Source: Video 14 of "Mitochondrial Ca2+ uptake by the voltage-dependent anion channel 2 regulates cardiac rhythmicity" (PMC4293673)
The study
The authors work on calcium handling and heartbeat in zebrafish embryos, including tremblor mutants, which lack the cardiac sodium-calcium exchanger NCX1h. They use a small compound, efsevin, and raise or lower the levels of mitochondrial proteins, among them VDAC2, a channel of the outer mitochondrial membrane, and look at how the heart contracts.

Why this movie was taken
It belongs to a set of three in which VDAC2 is knocked down with a morpholino; the other two show tremblor embryos, without and with efsevin. This one shows the heart of a living wild-type embryo at 2 days post-fertilisation, injected with the VDAC2 morpholino at the one-cell stage. No efsevin is mentioned for it. Single panel; it appears to be transmitted light in natural colour, with no fluorescent marker stated. There are no labels, clock or scale bar in the frames, so the heart is not marked. The frame interval and scale are not given for this movie.

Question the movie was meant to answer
How does the heart move in a wild-type embryo when VDAC2 is knocked down?

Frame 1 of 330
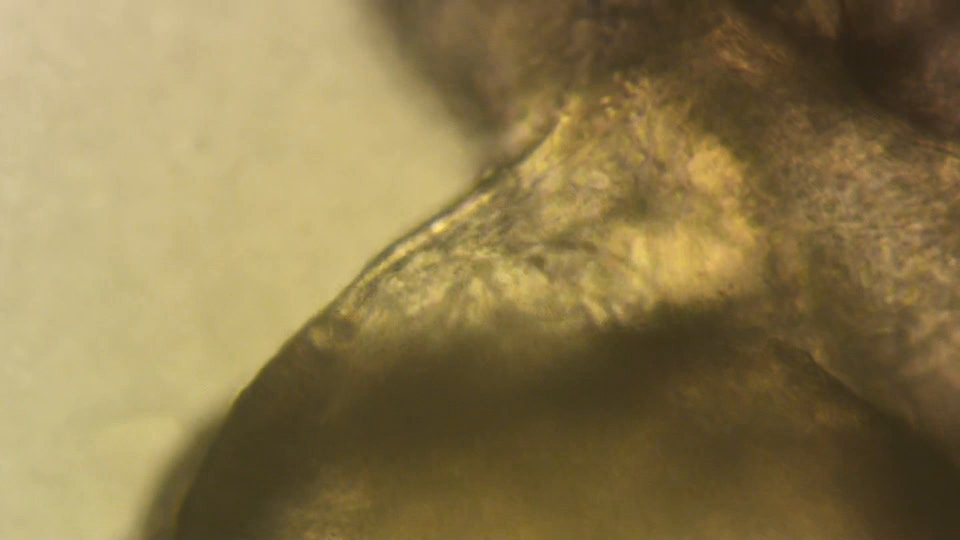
The two-chambered heart of a 2-day zebrafish embryo lies in the translucent wedge between the head and the dark, light-blocking yolk, enclosed by the thin pericardial wall and overlying skin that form the wedge's smooth outer edge. By this age, in normal embryos, blood enters the atrium and passes to the ventricle. An action potential spreads through coupled cardiomyocytes, calcium enters and is released from the sarcoplasmic reticulum, and myofibrils shorten; SERCA and NCX1h then clear the calcium so the muscle can relax. Mitochondria can also take up some of it, and VDAC2 gives calcium a route across their outer membrane.

The morpholino tests whether a heart that still has NCX1h needs normal VDAC2 levels to beat rhythmically. If the exchanger and SERCA suffice, atrium and ventricle should contract in regular, coordinated turns; if not, beats might become irregular or fragment into local twitches.

For now the embryo has a formed pericardial region, and its wall slopes fairly flatly from head to yolk without the marked ballooning of severe oedema. The mottled tissue inside probably includes the chambers, but their borders are indistinct without a label. One still cannot show the contraction phase, or whether the heart is beating at all.

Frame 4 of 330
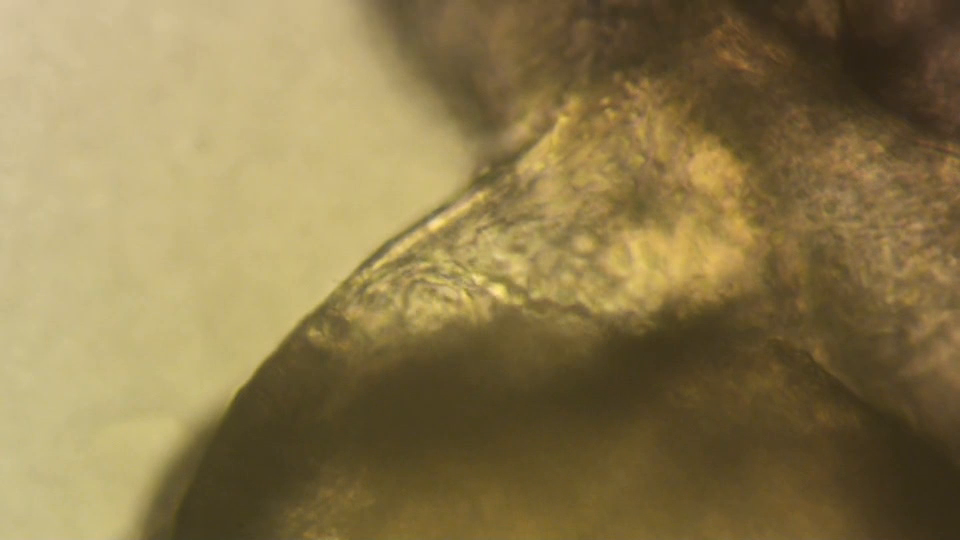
The heart is contracting: myocardium between the pericardial wall and the yolk moves as a broad, connected sheet, while head and yolk hold still, so this is not the embryo twitching or drifting. A boundary that crossed the middle of the wedge has swept toward the yolk. The tissue below it has gathered into a compact, curved fold, while the mottled region on the head side now occupies more of the space. Most of this happens by the third frame and then slows, as expected when a chamber nears the end of its shortening.

The yolk-side chamber is probably the atrium, where blood enters in normal embryos, emptying into a filling ventricle; without labels, that assignment is tentative. Two details fit it: a small rounded body, probably a blood cell, appears in the head-side region at frames 3 and 4, and the outer wall over that region is pushed outward slightly, by about a tenth of the chamber wall's travel.

Such coordinated shortening suggests that an action potential and its calcium release reached many cardiomyocytes together despite the VDAC2 morpholino, unlike the isolated local twitches of fibrillation. Whether the chamber relaxes and repeats this regularly remains to be seen.

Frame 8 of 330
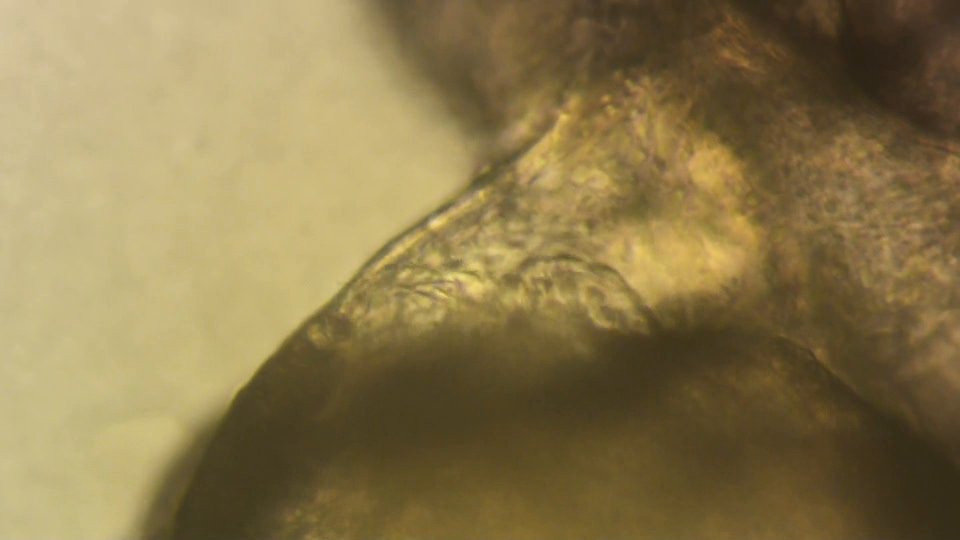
The yolk-side chamber is now relaxing and refilling, supporting its tentative identification as the atrium. Its wall, nearly flattened against the yolk, lifts from frame 5 as one continuous arch, rises mostly through frame 7 and then slows. The expansion begins in the part farther from the outer wall, while the folded tissue nearer that wall is still gathering until about frame 6 and looks compact at frame 8, so filling is uneven so far. Mottled structures appear under the arch by frame 8. Those hanging from its crest are probably folds of the inner wall; rounded ones lower down, beside the yolk, could be blood cells entering the chamber.

Meanwhile the mottled head-side tissue draws away from the clear space beside it from about frame 6, as expected if the ventricle is now contracting in its turn. Relaxation means enough calcium has left the atrial cytosol for the myofibrils to release, presumably via SERCA and NCX1h, even with VDAC2 targeted. This is one contraction and the start of one refilling; rhythm still needs repeated beats.

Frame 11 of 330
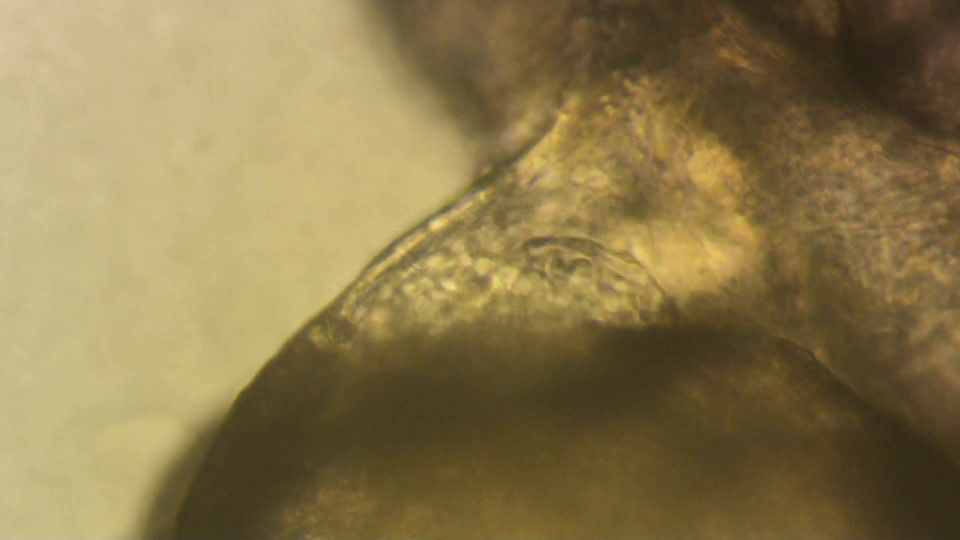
The atrium keeps filling, and the part near the outer wall, which lagged at frame 8, now catches up. Its compact folds loosen through frames 9 and 10, and by frame 11 small rounded bodies of similar size are packed there. They spread as the lobe opens, in step with its wall and without streaming past one another, so they are better read as lining folds or wall cells than as free blood. Blood itself may be among the rounded contents lower in the arch beside the yolk.

The arch rises mainly between frames 8 and 9, then creeps further and widens away from the outer wall, as a soft chamber would when nearing its filled volume. A curved inner contour under it may be endocardium, separated from the myocardium by cardiac jelly.

Both regions have now relaxed, so the uneven filling was a delay, not a segment stuck in contraction. Calcium is presumably low enough across the atrial wall for myofibrils to release. The head-side tissue changes little, and a second beat is still needed to judge rhythm.

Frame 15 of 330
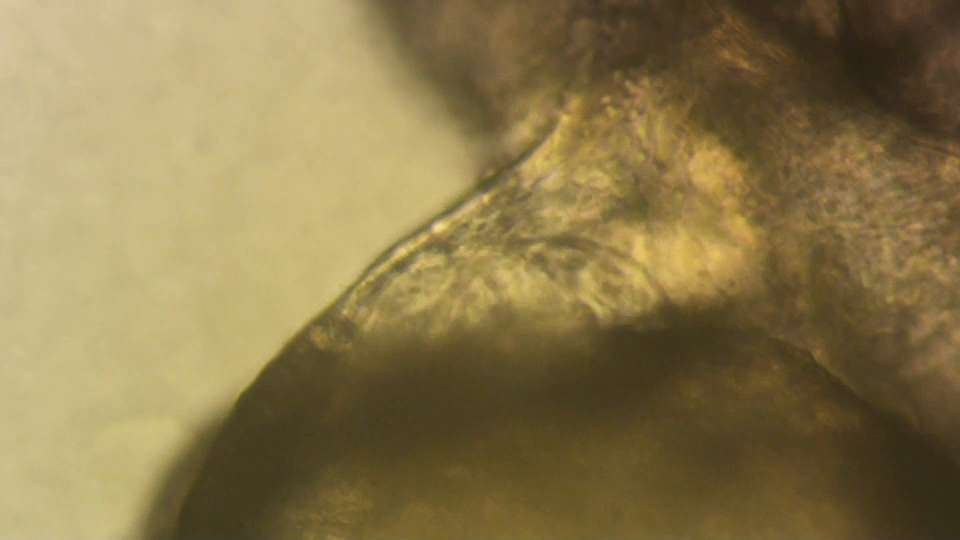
The atrium finishes filling, pauses near full volume, and by frame 15 is starting its second contraction. Through frames 12 to 14 the arch hardly moves, while the part near the outer wall rounds into a smooth lobe edged by nested curved contours, probably stretched myocardium and endocardium. At frame 15 the arch softens and dips slightly, the contents smear into streaks, and mottled head-side tissue spreads along the outer wall, as expected if blood is being pushed into a relaxed ventricle.

The outer wall, which had been pushed outward after the first atrial collapse, has sunk back to its starting position by frames 13 and 14. That is what a ventricle lying behind it would do by ejecting its blood before the next atrial stroke.

During the pause, atrial calcium is presumably low until the next pacemaker impulse triggers release. The first contraction was already under way at frame 1, so the atrium has begun two beats about 14 frames apart. That single interval cannot yet establish regularity, but both lobes relaxed before the new beat, with no local twitching visible.

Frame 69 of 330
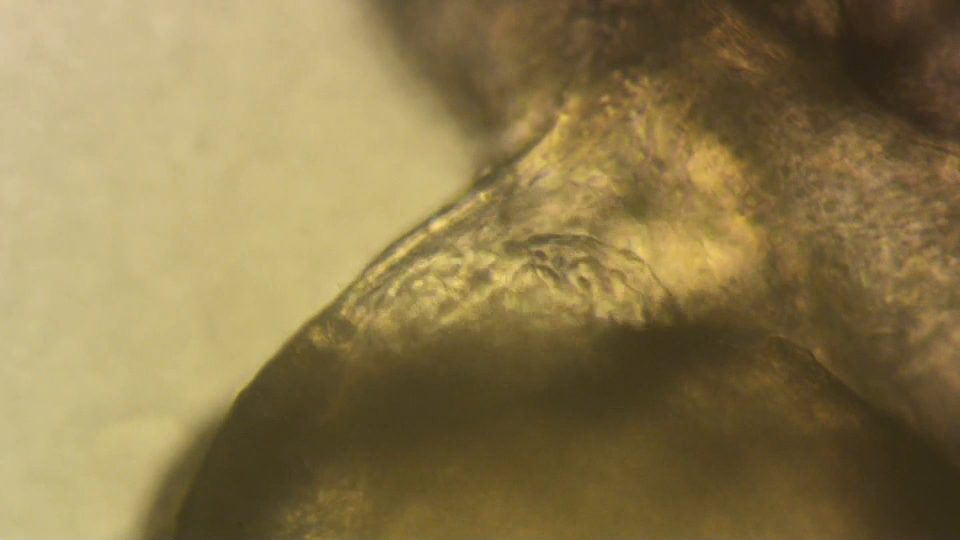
The atrium is still beating in the same coordinated way, with no sign of deterioration. Its wall is full at frame 57, blurs as it collapses through 59 and 60, lies nearly flat against the yolk at 62, then rises again to match its frame 55 state by 69. One cycle therefore takes about 14 frames, like the first interval. The downstroke near 58 falls about three such intervals after the one at 15, which fits a steady pacemaker.

Refilling repeats its earlier order: the part away from the outer wall lifts first at 64, while the part nearer it stays folded until about 67 to 69. This lag is thus a recurring feature of this heart. Head-side tissue spreads as the atrium empties and withdraws as it refills, supporting alternating atrial and ventricular action.

Each relaxation implies calcium is cleared in time, probably by SERCA and NCX1h. Normal VDAC2 levels seem unnecessary for this rhythm, although residual VDAC2 or other VDACs could contribute; knockdown is not measured here.

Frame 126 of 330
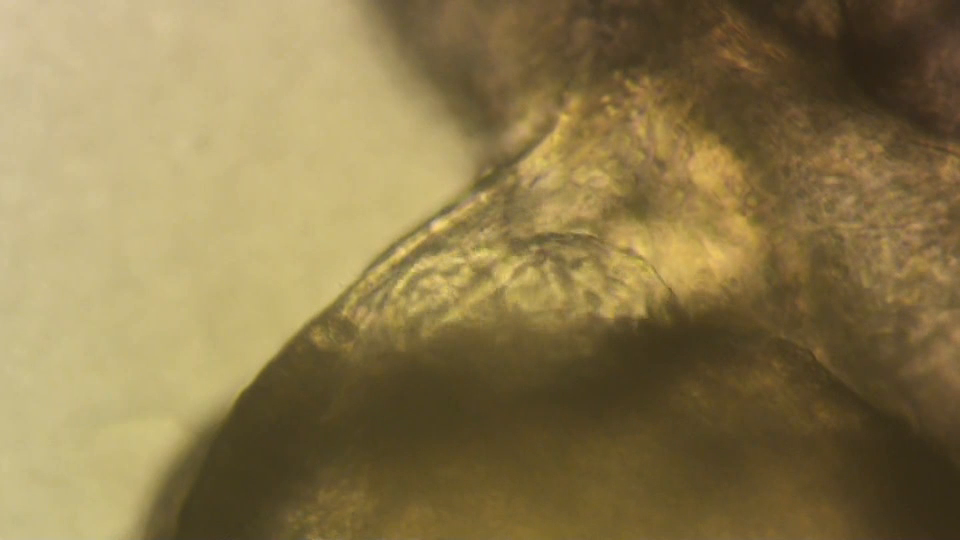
The atrium keeps beating as one coordinated chamber at an unchanged pace. It is full at frame 114, collapses at 115, lies low by 117 to 119, then refills and at 126 returns to its frame 112 state, again about 14 frames per cycle. The downstroke falls 57 frames after the one near 58, close to four whole cycles, so no sustained rate change is evident.

The part away from the outer wall is already low at 117 while the part nearer that wall still bulges, and it lifts first, by 121. It thus reaches its smallest size about two frames before the part nearer the outer wall, and refills first too. A wave of activation and calcium release, followed by relaxation along the same path, could produce this, but crowding against the yolk and outer wall could also delay one side. The inlet is not visible, so the order cannot be matched to the path from venous end to outlet.

Head-side tissue again spreads as the atrium empties, with a rounded body, probably a blood cell, in it at 117 to 119, and withdraws during refilling. The ventricle probably still follows in turn. No chaotic twitching or progressive dilation has developed, as expected if remaining calcium clearance suffices.

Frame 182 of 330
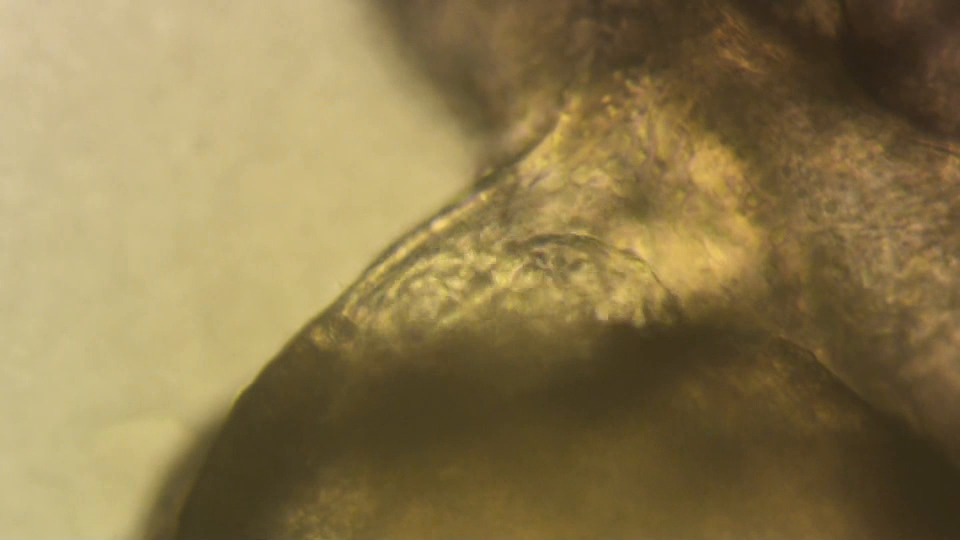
The atrium holds the same pace and stroke, so the heart with VDAC2 targeted shows no cumulative loss of rhythm or excursion. It begins to collapse just after frame 171, about 57 frames after the downstroke at 115, the same spacing as between 58 and 115. That fits four beats of about 14 frames each time, and so a stable pacemaker.

The wall drops from full to nearly flat between 171 and 175 but is still refilling at 182. Such asymmetry would fit rapid calcium release followed by slower pumping out of the cytosol, although venous filling also limits how fast the wall rises. The part away from the outer wall again flattens and lifts first. The probable ventricle expands by 175, with rounded bodies in it that are probably blood cells, then withdraws.

The atrium also returns to its frame 126 shape. If calcium were accumulating between beats, relaxation should become less complete; no such stiffening is visible. VDAC2 may therefore be only an accessory calcium route at this age while NCX1h works, though calcium itself is not measured here. Longer loss need not be harmless: mice lacking it in heart muscle develop dilated cardiomyopathy by 16 weeks (PMC8319341).

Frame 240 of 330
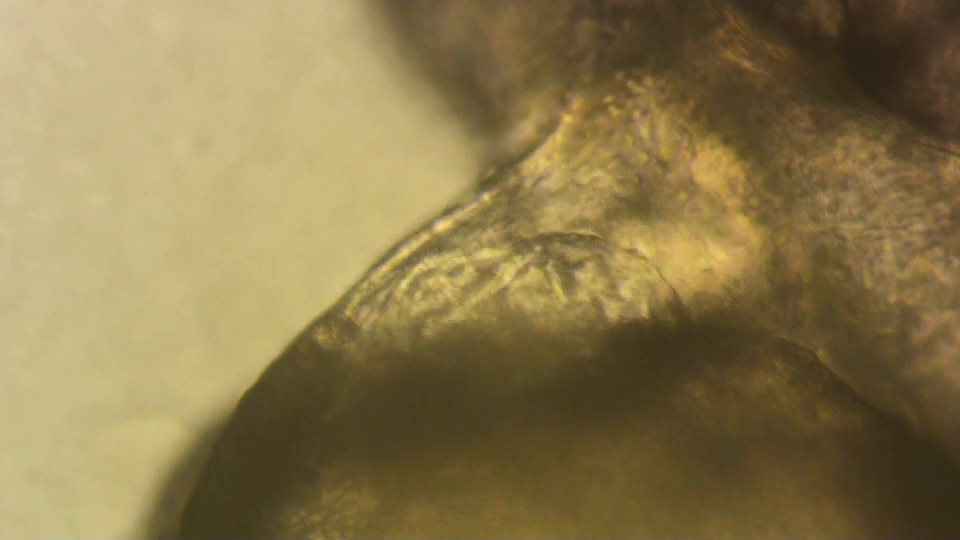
The heart keeps its rhythm and coordination, with no visible disturbance from VDAC2 targeting. The atrium starts to collapse just after frame 228, about 57 frames after the previous recorded downstroke and about 213 after the one at 15. That fits 15 cycles of roughly 14.2 frames, and the beats between keep the same spacing, so the pacemaker has held its rate.

The part away from the outer wall is again flattest at 233 and arches up by 235, while the part nearer that wall stays folded until about 238. The same order in every sampled cycle favours a fixed activation path or anatomical constraint over wandering calcium waves, which would probably shift between beats.

Dark folds beneath the crest look similar at 226 and 240. Blood cells would be rearranged by each stroke, so these are more likely endocardial or wall folds; the rounded body at 238 could still be a blood cell.

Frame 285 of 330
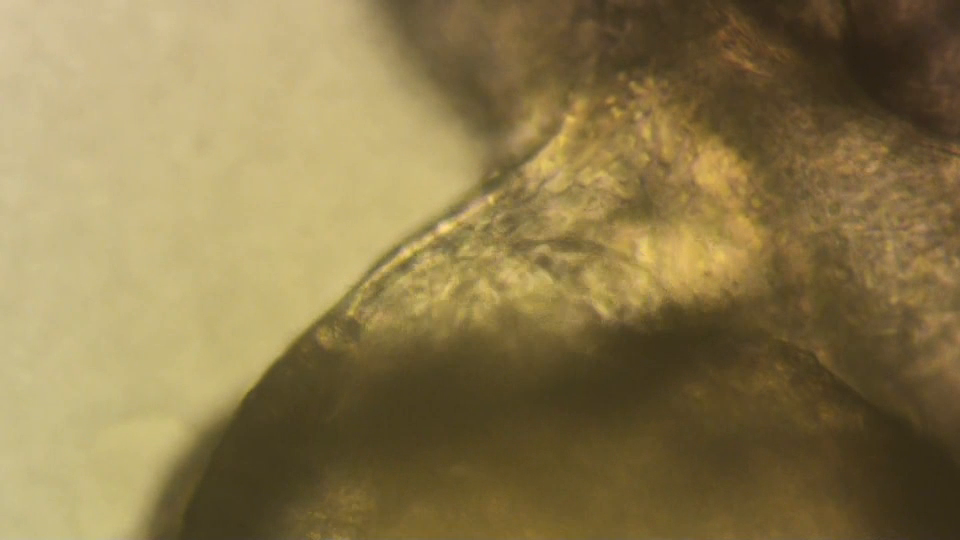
The heart is entering another coordinated atrial contraction, on schedule. The wall is full at frame 283, then dips and blurs at 285, as it did at 271. That puts 285 about 14 frames after the last downstroke and 270 after the one at 15, fitting 19 cycles of roughly 14.2 frames, so the pacemaker has probably neither slowed nor skipped.

Atrial filling is also unchanged, with the full outline at 283 matching frame 240. As the chamber shortens, the part nearest the outer wall gathers into parallel ridges, seen at 276 and 278, which open into a smooth lobe by 283. Probably the endocardium and cardiac jelly buckle as the myocardium shortens, then stretch flat as blood returns.

This makes the embryo a useful control: if efsevin failed to restore rhythm in tremblor hearts given this morpholino, general damage from the injection would be an unlikely cause. It assumes that the knockdown worked, which the movie cannot show.

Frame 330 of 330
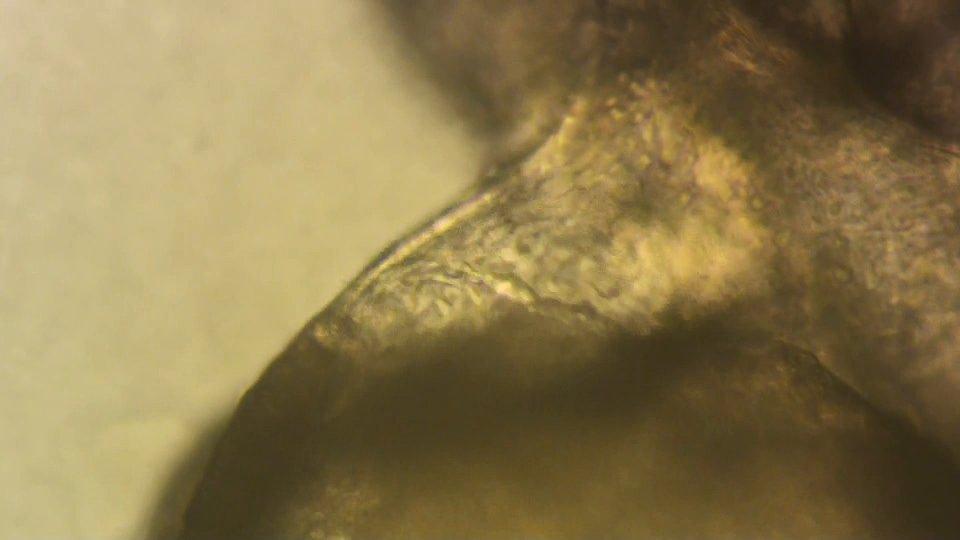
The heart ends the movie in another coordinated atrial beat, with the rhythm intact. The atrium lies flat against the yolk at frame 318, refills from 319 to 327, blurs into contraction at 328, and by 330 matches its 316 state. This downstroke comes about 43 frames after the one at 285 and 313 after the one at 15, fitting three and 22 cycles of roughly 14.2 frames.

At 330 the wall slopes, already low away from the outer wall and still raised nearer it, so the atrium again seems to empty in the same direction. Head-side tissue spreads meanwhile, as expected if the ventricle is receiving blood.

With NCX1h present, calcium clearance is probably sufficient for full relaxation each beat despite VDAC2 targeting. The atrium shows neither fibrillation nor arrest, but ventricular borders stay indistinct, and without a time scale or uninjected sibling a modest change in rate or force cannot be excluded.

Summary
In this two-chambered heart, each action potential should release calcium in coupled cardiomyocytes, shorten the myofibrils and end as SERCA and NCX1h clear calcium; none of this is measured here. The probable atrium, against the yolk, collapses as a connected sheet by frames 3–4, refills from frames 5–11, pauses near full volume at 12–14 and contracts again at 15. Head-side tissue, probably the ventricle, spreads as the atrium empties and withdraws from about frame 6 as it refills. The outer wall bulges slightly after each atrial stroke and sinks back before the next.

This cycle repeats throughout. The movie holds 24 collapses, and the 23 intervals between them range only from 14.0 to 14.5 frames (mean 14.2), with no missed beat or pause. Excursion is steady too: the tissue change per beat stays within about 5% of its mean, once slight embryo drift late in the movie is allowed for. The heart therefore relaxes and contracts repeatedly with VDAC2 targeted, without visible oedema developing.

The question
The VDAC2-morpholino heart beats rhythmically and in a coordinated way. The atrium contracts and refills as one chamber, and the probable ventricle follows in turn. Frames 1–15 show one full cycle, frames 55–69 and 112–126 show its repetition, and every beat to frame 330 keeps the spacing. No fibrillation or arrest is visible. In the companion tremblor embryo given the same morpholino, the pericardium is swollen and the heart shows no repeating whole-chamber cycle, so loss of NCX1h, not the morpholino alone, goes with the lost rhythm.

The movie clearly answers whether gross atrial rhythm persists, but only partly answers whether VDAC2 loss is harmless. Ventricular borders are indistinct, knockdown is not demonstrated, and there is no time scale or uninjected sibling in the same view, so modest changes in rate, force or conduction could be missed. Later harm is possible: mice lacking VDAC2 in heart muscle develop dilated cardiomyopathy by 16 weeks (PMC8319341). The movie cannot test efsevin's action.

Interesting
1. The part of the atrium away from the outer wall reaches its smallest size about two frames before the part nearer that wall, and refills first (117–121, 233–238, 330). An activation wave may cross the chamber, or neighbouring tissue may delay one side. The order is fairly certain, its cause is not, and since the inlet is not visible, its direction relative to blood flow is unknown. Optical mapping of voltage or calcium, with the venous pole labelled, would distinguish them.

2. Most mottling inside the atrium belongs to its wall. The folds beneath the crest (226 and 240) and the ridges and rounded bodies near the outer wall (11; 276 and 278, smooth by 283) return almost unchanged every beat, as free blood cells would not. Endocardium and cardiac jelly may buckle as the myocardium shortens. Contents low in the chamber and in the filling ventricle do rearrange between beats, including rounded bodies at 3–4, 117–119 and 174–175, so blood is probably moving there. Labelled endocardium and red cells would settle it.

3. The wall falls in about four frames but takes about eight to rise (171–182), and large and small strokes do not obviously alternate. Calcium clearance may leave reserve at this rate, though filling also shapes the upstroke. Confidence in this explanation is low. Calcium imaging during faster pacing, in morphants with measured VDAC2 loss and in siblings, could reveal a hidden deficit.

